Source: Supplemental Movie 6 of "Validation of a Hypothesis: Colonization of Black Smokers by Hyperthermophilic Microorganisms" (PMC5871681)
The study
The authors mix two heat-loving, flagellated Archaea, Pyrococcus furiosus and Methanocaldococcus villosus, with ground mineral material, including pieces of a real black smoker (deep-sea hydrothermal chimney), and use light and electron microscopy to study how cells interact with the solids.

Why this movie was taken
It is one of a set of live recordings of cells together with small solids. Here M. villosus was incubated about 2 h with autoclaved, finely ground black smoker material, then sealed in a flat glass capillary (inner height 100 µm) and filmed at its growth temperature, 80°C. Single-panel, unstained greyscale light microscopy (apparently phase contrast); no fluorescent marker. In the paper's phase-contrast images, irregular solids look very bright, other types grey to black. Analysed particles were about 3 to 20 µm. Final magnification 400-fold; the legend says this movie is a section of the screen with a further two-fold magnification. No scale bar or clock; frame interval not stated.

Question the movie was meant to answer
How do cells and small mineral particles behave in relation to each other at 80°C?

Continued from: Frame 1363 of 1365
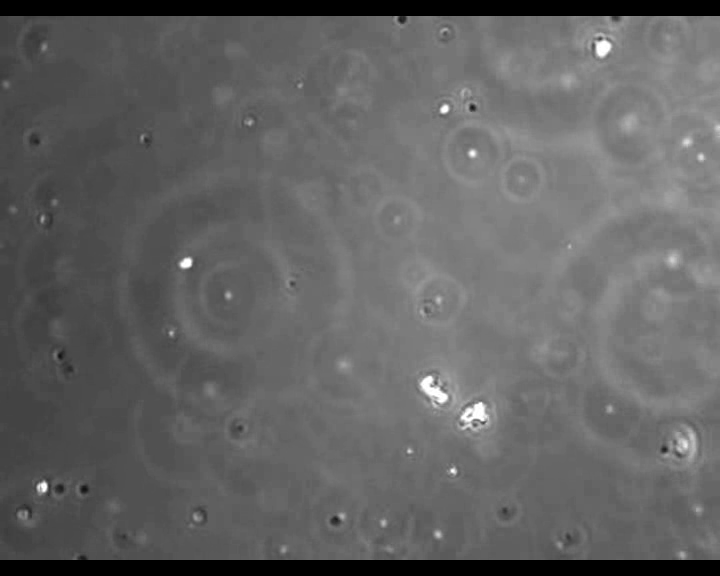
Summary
*M. villosus* can swim and adhere with archaella, so attached cells could in principle pull on loose mineral. Throughout, most small bodies, probably cells, remained off the smoker grains. Many crept with slow, depth-dependent flow, and a minority moved too fast to follow. Most visits to grains were short, though some small bodies lingered along the largest grain (about 34–79 and 1087–1108).

The grains changed more. The central grain came loose after about frame 301, tumbled across the field, stopped beside a neighbour by 388 and settled by about 625. The lower-left grain rocked for hundreds of frames, came loose near 757–763, tumbled toward this pair, blurred, then turned back and glided up past the left-hand cells as a large ring. Another grain entered near 857, paused, crossed above the pair and was near the lower right edge at 1363. The middle right-hand grain left its plane from about 947, the largest by 1159, while the upper right-hand grain stayed put and the pair stayed together.

Local, repeatedly reorienting motion fits attached cells rotating their archaella. Convection at different depths remains possible, because the bodies that travel with grains cannot be proved to be cells.

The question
Partly. Grains and cells behave in mixed ways. Some grains stay in place, some rock, and others travel and tumble several of their own lengths (319–388, 757–811, 947–1108, 1243–1363). They start and stop separately and head different ways while nearby small bodies creep or hold still, so one uniform current cannot explain this. In the authors' companion film of *P. furiosus*, captioned as cells moving lava particles, single grains likewise wander among stationary ones. Most cells remain off the rock at the end and no coat forms. Lasting adhesion is best supported by the dark bodies under the pair's second grain (about 1087–1363), though these may be mineral texture. Whether cells move the grains is not settled. The best rider candidates are a small body on the freed grain's leading edge (775–790) and a dark, cell-sized spot that stays on the later traveller (about 1042–1060 and 1090–1180). Either could be a mineral feature, and there is no cell-free control.

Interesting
First, grains came loose one after another, one after long rocking, and the largest changed face directly after a small body had moved along its side (1087–1111). Repeated tugging could fatigue their hold on the glass, or heating and flow could. I am fairly sure of the sequence, unsure of the cause. Compare release rates with live cells, killed cells and no cells at 80°C.

Second, some loose grains left the focal plane gradually while the pair stayed sharp. Compact mineral should sink through the capillary quickly, so cells or updraft may support it, unless these bodies are unusually light. Confidence in the depth change is high, in lift moderate. Track depth by holography, with tracer beads reporting flow and density-matched grains as controls.

Third, the population looks divided. Most in-focus dark bodies drift or stand still, while about one sighting in eight early on, rising to one in four late, has no counterpart nearby three frames before or after. These are probably swimmers, since this species reaches close to 500 body lengths per second [PMC4187195]; the slow ones may be unenergised or tethered to glass. Confidence is moderate. Use high-speed tracking while varying hydrogen supply, and compare with non-archaellated cells, if obtainable.

